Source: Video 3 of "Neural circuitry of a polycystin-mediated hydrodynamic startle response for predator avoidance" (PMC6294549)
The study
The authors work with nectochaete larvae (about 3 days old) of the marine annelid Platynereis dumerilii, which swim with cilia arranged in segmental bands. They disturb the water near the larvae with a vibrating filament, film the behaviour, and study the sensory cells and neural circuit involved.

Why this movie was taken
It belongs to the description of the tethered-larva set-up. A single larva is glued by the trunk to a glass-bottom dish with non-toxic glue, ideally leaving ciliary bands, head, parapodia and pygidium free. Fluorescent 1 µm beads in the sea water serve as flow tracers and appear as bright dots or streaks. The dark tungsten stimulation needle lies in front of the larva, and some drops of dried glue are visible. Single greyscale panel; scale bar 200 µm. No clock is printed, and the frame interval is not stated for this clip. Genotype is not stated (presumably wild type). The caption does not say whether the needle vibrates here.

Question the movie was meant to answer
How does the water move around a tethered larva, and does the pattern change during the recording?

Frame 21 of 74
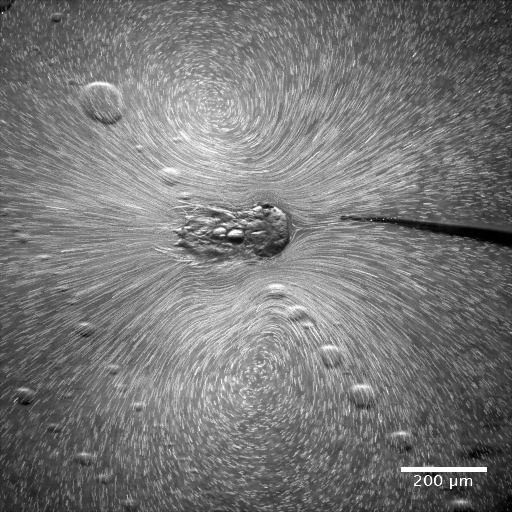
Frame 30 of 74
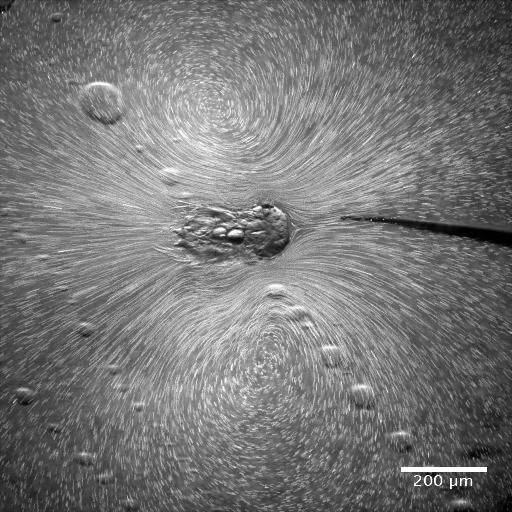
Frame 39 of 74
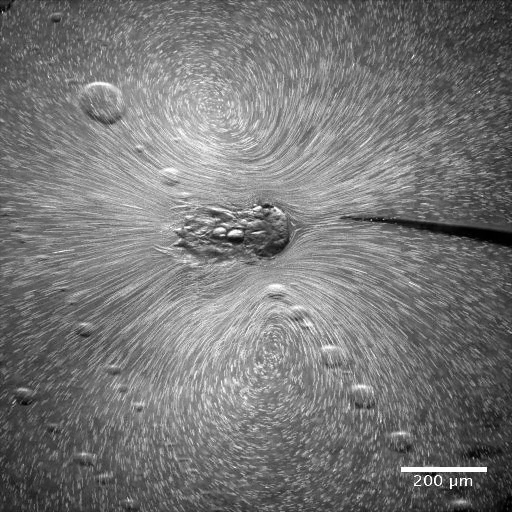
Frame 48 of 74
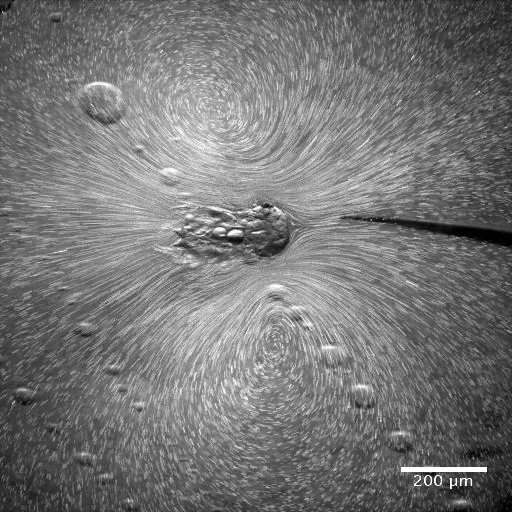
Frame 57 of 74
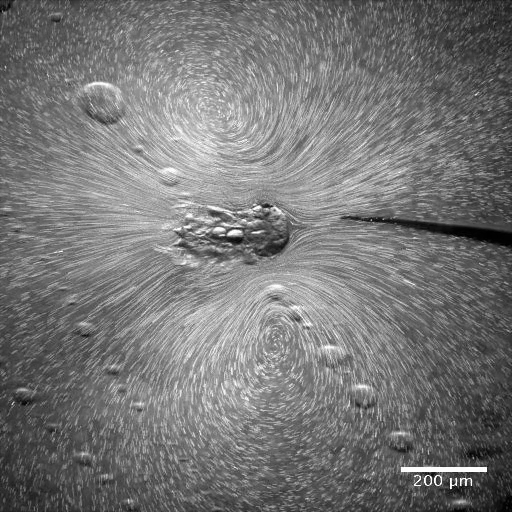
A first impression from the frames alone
One vortex migrates toward the body and headward while its partner stays nearly fixed. Seen: the glue-side vortex is loose and distant through about frame 21. By frames 48-72 it is a compact set of closed loops, about 70-80 µm nearer the body and 30-40 µm further headward. The opposite vortex moves only about 10-20 µm. Established: in viscosity-dominated flow, scaling all the thrust equally changes speeds but not where the vortex centres lie. Inference: the position, direction or height of ciliary force changed on one side, or the body tilted or rolled slightly. The fixed drops explain a constant asymmetry but not a drift. A change confined to one side is notable because arrests in these larvae are usually described as coordinated across bands.

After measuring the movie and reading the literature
Trunk thrust fades unevenly while head inflow persists
In one glued worm larva, filmed once, the flow pushed back beside the trunk halves on one side and weakens less on the other while inflow at the head barely changes, so the whirlpool on the first side slides toward the body and the head; the cause is not visible.

This is one event in one larva, and its cause was not tested: the clip resolves no cilia, has no clock and no focal series.

A tethered Platynereis larva drives water from head to tail, making two opposite whirlpools beside its body. The first reader saw the glue-side one slide toward the body and head. It does: centres found from streak orientation move 79-93 µm bodyward and 37-47 µm headward between frames 1 and 72, fastest at frames 36-45. The partner stays put to about frame 45, then drifts 14-30 µm bodyward. 'One-sided' should read 'more on one side'.

The movie hides its timing. It holds 25 distinct images, each shown three times and each a running projection over about 13 steps. Subtracting successive images recovers bead positions at both ends of the window; the two resulting velocity estimates agree where they overlap (r = 0.96).

Beside the posterior trunk, flow on the glue side falls from 3.1 to 1.5 px per step, while the mirrored side falls from 3.3-3.6 to 2.1. Flow ahead of the head stays nearly level (2.66 to 2.61; 2.86 to 2.76), or 5-14% down by quadrant. The unevenness survives a change of mirror axis and region: the lower/upper posterior ratio falls by 25-35% in 6 of 6 choices by steps 25-31, against 7-12% in the anterior control. Against a clean one-sided story, the upper side also starts falling by steps 18-23 and is catching up at the end. The late-minus-early field is headward and centred on the trunk. So trunk thrust fell while head inflow was kept, which would move the force centre headward.

Why is open. Uneven slowing of the trunk ciliary bands (about 45%) and movement of parapodia and chaetae that tilts or shields cilia (about 40%) both fit; the lower flank and chaetae do change, though beads overlie them. A focus shift fits poorly, and head, gut and tail patches move under 2 µm.

The paper does not describe the change (text; figures; form). Nearest is Verasztó 2017: spontaneous arrests synchronous across all bands, with separate left and right trunk-cilia modules. Video 2 shows, in one trial, head flow restarting on one side first after an evoked arrest, which is related but not a repeat. High-speed imaging of trunk cilia and parapodia on both sides would decide.

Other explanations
1. Parapodial/chaetal movement, stronger on the glue side, tilting or shielding trunk cilia. For: lower chaetae blur/splay, lower flank texture changes, upper flank changes less and later. Against: beads overlie those patches, and the paper describes evoked elevation as left-right symmetric. About 40%; may act together with ciliary slowing.
2. Whole-body tilt or roll. Against: head, gut and tail shift under 2 µm, match 0.87-0.94. For: a small head shift (0.7 px) does occur. About 5%.
3. Focal-plane shift through steady flow. Against: edge sharpness of body, big drop and needle changes by about 5% or less; posterior but not anterior speed falls. For: one glue drop varies about 8% (128.7→118.6→128.7). No focal series, so not excluded; about 5%.
4. Projection artefact. It smears timing, but the change is in differenced data with two agreeing estimates. About 2%.
5. Fixed glue drops: can shape constant asymmetry, not a drift. About 2%.
6. Equal slowing of all bands: contradicted by unequal anterior/posterior loss. Under 5%.
7. Needle vibration: judged absent by eye only; registration of the needle failed because beads stream across it.

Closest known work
PMC5531833 (Verasztó 2017; opened) is nearest. It reports spontaneous arrests synchronous across all ciliary bands in 3-day larvae, paratroch cilia resuming 19±3 ms after the prototroch, and a connectome with a prototroch module plus left and right trunk-cilia modules. Same: animal, stage, head versus trunk bands. Left as new: a partial, uneven loss of trunk-driven flow with head inflow kept; seen once, as flow and not as cilia.
PMC6294549 (source; opened): evoked closures with unequal prototroch/bodytroch latency; bilateral wiring; no spontaneous uneven change.
PMC4059887 (Randel 2014; keyword passages): visual motorneurons contact muscle and ciliary band; abstract reports bending to one-sided light. No trunk flow.
PMC7017327 (review; keyword passages): unilateral ciliary reversal in ctenophores, local reversal in echinoderms; returned passages show none for annelid trunk bands.
PMC12387772 (keyword passages): anatomy, ciliomotor module.
PMC11412693 (keyword passages): prototroch frequency rises with pressure; no side comparison.
PMC7017328 (Stentor flow reorganisation): listing only, not opened.

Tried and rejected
Early/late mean-image difference: dominated by streaks. Velocity-fit vortex centres at fine time: about ±10 px noise, two failures; orientation-based centres used. Needle and drop registration: unreliable because beads stream over them. Upper-head speeds: too noisy. A first claim that the upper side holds steady until late was dropped: a check shows it already falling at t18-23. Time scale: Videos 2 and 8 advance about 13-15 ms per distinct image by their printed clocks; if Video 3 was made alike, the clip spans about half a second; at one camera frame per step, about 0.1-0.16 s. Duration stays open. Registration first failed on a software argument, repeated in a check. Of five other movies allowed, two were opened; no other caption describes bead flow round a tethered larva.

